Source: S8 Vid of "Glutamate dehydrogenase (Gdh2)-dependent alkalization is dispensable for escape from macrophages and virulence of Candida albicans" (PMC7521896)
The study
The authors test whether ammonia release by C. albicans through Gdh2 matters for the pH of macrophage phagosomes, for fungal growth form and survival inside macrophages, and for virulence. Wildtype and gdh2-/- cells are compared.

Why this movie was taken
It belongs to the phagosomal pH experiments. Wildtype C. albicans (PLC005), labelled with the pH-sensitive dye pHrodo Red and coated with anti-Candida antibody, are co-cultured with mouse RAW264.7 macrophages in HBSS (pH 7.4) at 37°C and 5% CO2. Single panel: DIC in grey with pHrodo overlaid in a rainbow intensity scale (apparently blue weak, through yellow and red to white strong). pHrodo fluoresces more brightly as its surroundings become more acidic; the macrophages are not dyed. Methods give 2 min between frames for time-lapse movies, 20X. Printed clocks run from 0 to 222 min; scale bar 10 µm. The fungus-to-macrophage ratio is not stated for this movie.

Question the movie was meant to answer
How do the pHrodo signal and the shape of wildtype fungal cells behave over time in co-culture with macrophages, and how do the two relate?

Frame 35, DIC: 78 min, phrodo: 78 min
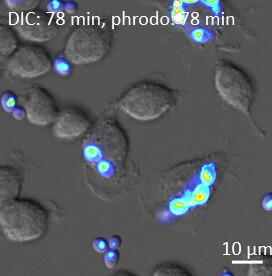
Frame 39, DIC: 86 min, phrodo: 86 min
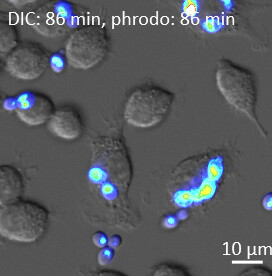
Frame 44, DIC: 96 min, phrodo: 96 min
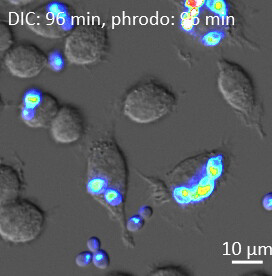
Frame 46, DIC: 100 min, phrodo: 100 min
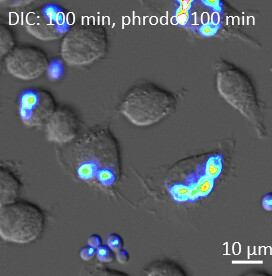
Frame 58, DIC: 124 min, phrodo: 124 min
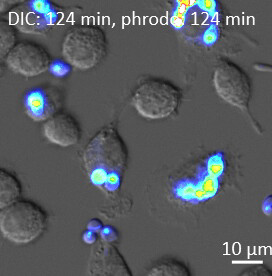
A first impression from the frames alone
PHrodo signal spreads from one phagosome into the host as that yeast loses its sharp peak. Frames: up to about 70 min the two yeasts are bright with little signal around them. From about 76-82 min a weak haze appears beside the upper/left yeast only. It becomes a separate strip reaching toward the vesicle cluster by 112-128 min, and later small puncta lie in the tail (about 174-200 min). Over the same period this yeast's compact core becomes a broader, flatter bright disc, while its neighbour keeps a peak. Established: pHrodo is dim at cytosolic pH, so visible haze away from the fungus suggests acidic vesicles rather than simple leakage into the cytosol. Inference: labelled wall or dye may leave the phagosome by tubulation, budding or shedding and travel through the endolysosomal system. If so, a phagosome could lose pHrodo signal without any pH change, which would confound the readout. Glare from a bright yeast is weakened by the absence of haze early on and by its one-sidedness.

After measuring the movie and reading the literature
Yeast dye signal may spread into some macrophages
In one closely measured macrophage, and less certainly in some others, faint signal from a dye attached to swallowed Candida appears elsewhere in the host cell, which would complicate using that dye to read acidity around the fungus.

Wildtype Candida carrying an acid-sensing dye were watched inside macrophages. The first reader saw faint signal spreading from one yeast into its host. In that one macrophage the haze is real: on the yeast's host side it rises from 0.7 to 7.0 units by 112-130 min, while the opposite side stays at zero. It grows as the yeast's displayed peak falls, the reverse of glare, and 2 of 2 sampled yeast-free neighbours show nothing. By frames 55-62 it is a separate strip.

Details need correcting. Traces begin by 46-58 min, and the neighbouring yeast's half gains a little too. From about frame 61 the cell swallows more labelled yeasts, so later spread over the cell body is weak evidence. Tail spots are few.

It is not shown to be general. One chosen S9 cell repeats the rise, and one S12 cell carries a strip for hours and keeps signal after a round body emerges. But paired tracking gives 5 of 8 rising clusters in S6, none of the 3 whose yeast area did not grow, and in S7 only 2 of 6 rise while 4 of 6 fall. Rising yeast load can explain the S6 result.

The acidic-vesicle argument fails as stated. In the authors' calibration the dye at pH 7 keeps more than half its pH 4 brightness, so visible haze need not be acidic. In S8 Fig, which shows this field at 222 min, diffuse glow remains in the central macrophage after ionophores. The same figure shows host signal in the separate dye panel, so the overlay did not create it.

What is seen is signal away from the yeast. What is untested is whether the label moved there in tubules or vesicles, leaked as loosely bound dye (the methanol wash was omitted), or in part is scattered light. Loss of dye from the phagosome is also unproven: the yeast's peak fell while its bright area grew, which swelling, luminal release, tilt or focus would also give. A weak hyphal filament remains possible, especially in S12, where the authors report hyphal growth.

The passages and figures read do not report host-wide signal, although Fig 6B measures the S12 strip as phagosome. Phagosome tubulation and fragmentation, and a rhodamine-ester label to follow fission, are known. What remains is a possible new instance with live Candida, and a caution. The paper's acidic-phagosome conclusion stands: the ionophore drop matches its pH 4 to 7 calibration.

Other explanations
1. Scattered or out-of-focus light within the host body, about 20%. For: widefield 20X; S6 clusters rise only where yeast area grows, 0 of 3 otherwise. Against: S8 strip separates from the yeast (7, 27).
2. Glare or colour bleed, about 5%. Against: medium side zero, anticorrelated with peak (15).
3. Loosely bound dye leaching, about 20% (within transfer). For: methanol wash omitted (13); glow survives ionophore (42). Against: neighbours stay at zero (35).
4. Weakly labelled germ tube, about 12% in S8, higher in S12. For: authors report hyphae in S12 (22). Against: round emerging body (27); resolution cannot exclude a filament.
5. Newly engulfed yeasts: main cause of spread after about 134 min (2, 7); a strong rival for S6 (41).
6. Autofluorescence or medium dye, under 3%: yeast-free cells show none (35).

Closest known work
PMC7984381 (opened), nearest: review describing phagosome tubules and fragmentation, listing a rhodamine succinimidyl ester (TAMRA) as a fission assay. Same: amine-reactive rhodamine label and the general process. Left as new: a possible instance with live Candida and pHrodo, and the caution for pH readout.
PMC6134096 (opened, 32): C. albicans in RAW cells; dye leaves phagosomes by hypha-driven rupture. Differs: dye loaded from lysosomes.
PMC9538179 (opened in part, 36): pHrodo-labelled fungi in macrophages; passages returned do not describe host-wide dye.
PMC7946854 (opened, 31): background. PMC7210971 (not opened, 25): melanin removal, possible parallel.

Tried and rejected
The first tracker lost the yeasts; replaced (15). Unpaired S6/S7 medians (26) mix different yeasts and S6 background drifts; paired tracking (41) does not support S7 and leaves S6 confounded by yeast load. Only 8 of 27 and 6 of 37 clusters were tracked for >=50 frames, and not classed as inside or outside cells, so that test is limited. Tail-blob counts have little weight; one of three sham windows caught a free yeast (35). S8 and S9/S12 cells were chosen, not sampled at random. My earlier claim that all four movies repeat the finding is withdrawn.

